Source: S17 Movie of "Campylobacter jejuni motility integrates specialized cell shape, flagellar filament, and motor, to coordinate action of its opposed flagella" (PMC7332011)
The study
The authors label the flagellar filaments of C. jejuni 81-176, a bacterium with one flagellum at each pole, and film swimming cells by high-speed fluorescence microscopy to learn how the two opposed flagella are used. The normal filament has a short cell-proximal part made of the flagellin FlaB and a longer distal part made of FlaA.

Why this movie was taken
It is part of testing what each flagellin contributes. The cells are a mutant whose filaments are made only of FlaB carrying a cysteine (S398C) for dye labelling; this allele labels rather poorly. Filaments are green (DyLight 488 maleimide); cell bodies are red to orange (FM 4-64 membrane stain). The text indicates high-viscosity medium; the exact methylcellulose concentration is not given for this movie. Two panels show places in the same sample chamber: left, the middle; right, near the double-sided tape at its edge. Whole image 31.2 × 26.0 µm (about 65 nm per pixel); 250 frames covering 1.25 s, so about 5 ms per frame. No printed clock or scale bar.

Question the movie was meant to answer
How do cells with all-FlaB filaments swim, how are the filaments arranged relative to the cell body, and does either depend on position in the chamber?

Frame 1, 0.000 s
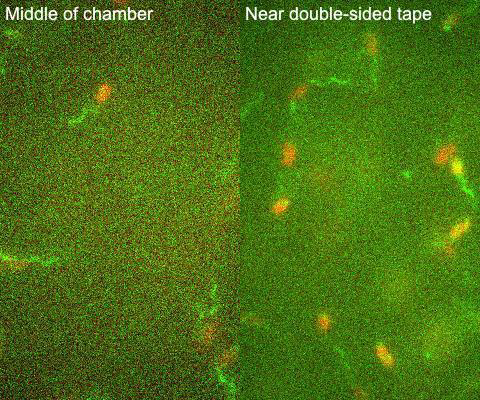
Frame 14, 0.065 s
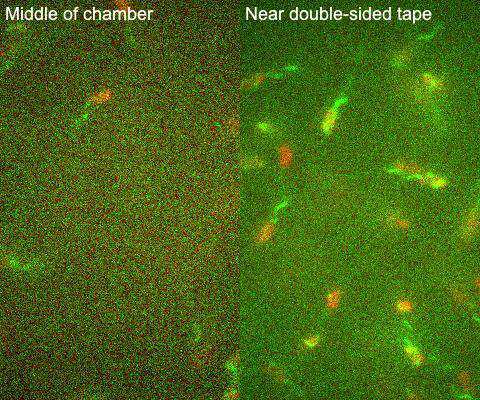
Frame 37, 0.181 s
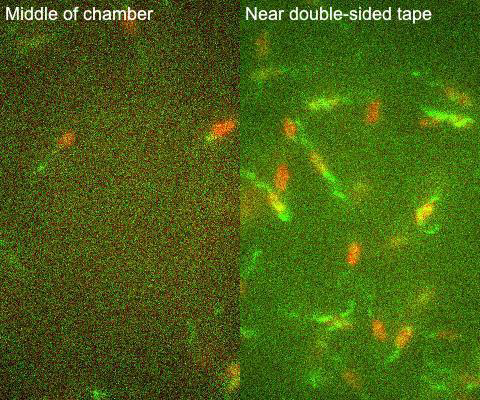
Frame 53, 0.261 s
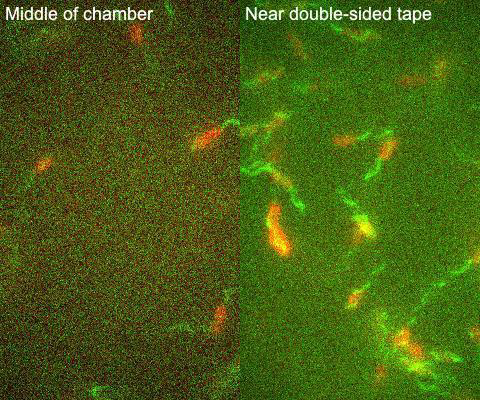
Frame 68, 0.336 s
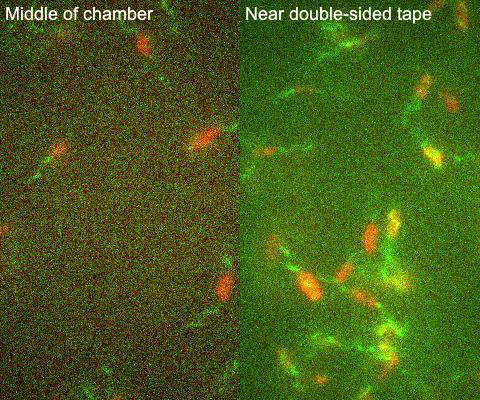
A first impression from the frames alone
One genotype shows two filament arrangements in one chamber: mostly wrapped-like near the tape, mostly unwrapped in the middle. Near the tape, flagellin dye usually lies over the body and behind it. Mid-chamber, a filament usually projects ahead of a sparsely dyed body, and several cells hold filaments out at both poles. Near-tape runners make about 60-90 µm/s and mid-chamber cells about 10-34 µm/s. The flagellin is the same, so arrangement cannot be set by filament composition alone. Inference: local motor torque, perhaps through oxygen and proton motive force, must pass a threshold before an all-FlaB filament wraps. Local viscosity or distance to a surface could also differ.

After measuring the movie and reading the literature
Some unwrapped leading flagella may pull their cells
The paper already reports that these all-FlaB bacteria wrap their leading flagellum near the oxygen-rich chamber edge but not in the middle; wave measurements in about five mid-chamber cells suggest, without a control strain, that the unwrapped leading flagella there are pulling, and one cell reverses its wave direction as it reverses its swimming.

Campylobacter jejuni has a flagellum at each pole and normally wraps the leading one round its body. The first reader noticed that all-FlaB cells do so near the tape but not in mid-chamber. That is real: a filament extends ahead in 14 of 20 moving mid-chamber tracks and 17 of 70 near-tape tracks, with median speeds of 15 and 49 µm/s. Tracks are not independent, and a front-brighter-than-back count is only 9 of 20 in mid-chamber. Green halves there during the movie, so dye on the body is a poor score.

It is also published. Results and the S17 legend state the contrast, S6 Fig plots the speeds, and oxygen and proton motive force are invoked. The paper's explanation is mechanical: at low speed, drag is too weak to wrap a rigid FlaB filament.

What I did not find there is rotation sense. The needed controls are missing: I did not analyse waves in a movie of known rotation sense, handedness is unmeasured here, and near-tape trailing filaments, which should push, gave mixed wave signs (4 of 8 as expected). With that caution, 9 of 9 uncrowded above-null mid-chamber leading segments, from about five cells, carry waves from tip to cell; with crowded segments it is 10 of 11. That direction would pull the cell. Five of five cells is only p = 0.06 by sign test.

The strongest evidence is one cell. In frames 18-48 it swims toward its only visible filament with waves at -64 to -70 Hz; from frame 51 it swims away and waves on the same filament run outward, 20 rising to about 46 Hz. An aliased reading would have this filament push hard against its own motion and then weakly with it, which is unlikely but not excluded, since an unseen second flagellum could add thrust. Nearly stationary cells have mixed signs, so the paper's picture may hold for some.

If the helix is left-handed, as TIRFM showed in the flaA-labelled strain, pulling means CW rotation. Pulling itself is known: the paper describes it in Δpgp1 cells, and in Shewanella a CW-pulling filament wraps only above a flagellin-dependent torque. New, if right, is its appearance in about five all-FlaB mid-chamber cells. Whether low oxygen raises CW bias, or low torque lets a pulling filament stay extended, is untested. Recording above 1000 frames/s would settle direction; a ΔcheY all-FlaB strain would test CW: unwrapped leaders still advancing with inward waves would refute it.

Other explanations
1. Paper's reading: a stiff all-FlaB leading filament, motors CCW by default, meets too little drag at low speed to wrap. For: position contrast, S6 speeds, less stretch under flow (text); outward waves in some nearly stationary cells (k71, k124, k276). Against: rearward waves in the five moving cells; slow near-tape tracks seldom show a front filament (4 of 17). About 25% as the main cause in moving cells. Compatible with some cells pulling.

2. Aliasing: true outward waves at about 123-152 Hz. For: paper's rotation about 100 Hz; 4 of 8 near-tape trailing waves have the non-propulsive sign, which aliasing would explain. Against: reversing cell; such rates in slow cells would match fast near-tape runners. About 25%; largely the same case as rival 1.

3. Bleaching or panel scaling. For: mid-chamber green halves. Against: extended leaders are directly visible. Under 5% for arrangement; a real concern for body dye.

4. Labelling: a dim trailing filament is missed. Plausible for 'front only' counts with this poorly labelling allele; does not explain wave sign, but an unseen second flagellum could supply thrust.

5. Local viscosity or surface distance: untested. The paper found cells near trapped air bubbles fast as well as those near tape, which favours oxygen.

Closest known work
PMC7332011 (source, opened by passages): same contrast and same oxygen/PMF idea; pulling by a leading filament, motors presumed CW, in Δpgp1. Left as new: apparent wave direction in about five all-FlaB mid-chamber cells and one wave reversal.
PMC6299084 (Shewanella putrefaciens, opened by passages), nearest mechanism: a left-handed polar filament pulls on CW rotation and wraps only above a torque that depends on flagellin type; FlaA-only filaments never screw. Differs: monopolar, no oxygen comparison.
PMC6158295 (Helicobacter suis, opened by passages): bipolar cells with both bundles extended swim slowly; authors say they cannot tell pushing from pulling.
PMC5711944 (Pseudomonas putida push/pull/wrap) and PMC7834020 (H. pylori slower on CW): search abstracts only, not opened.

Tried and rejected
- Near-tape wave directions: 4 rearward and 4 forward of 8 above-null trailing segments; null higher (95th percentile 58 against 21) and biased rearward (mean asymmetry -0.17 against -0.04 mid). Unusable, and a warning about aliasing.
- Mid-chamber trailing filaments opposite a pulling leader: L48 back +42 and L208 back +70 Hz, both below the null, so not readable; taken at face value they would oppose the motion.
- Nearly stationary mid-chamber cells: k71, k124, k276 outward; k125, k162, k278 inward; crowded and weak.
- S16: no clean leading-filament wave.
- Body green/red as a wrapping score: confounded.
- Blur test for aliasing: inconclusive because exposure is unknown.

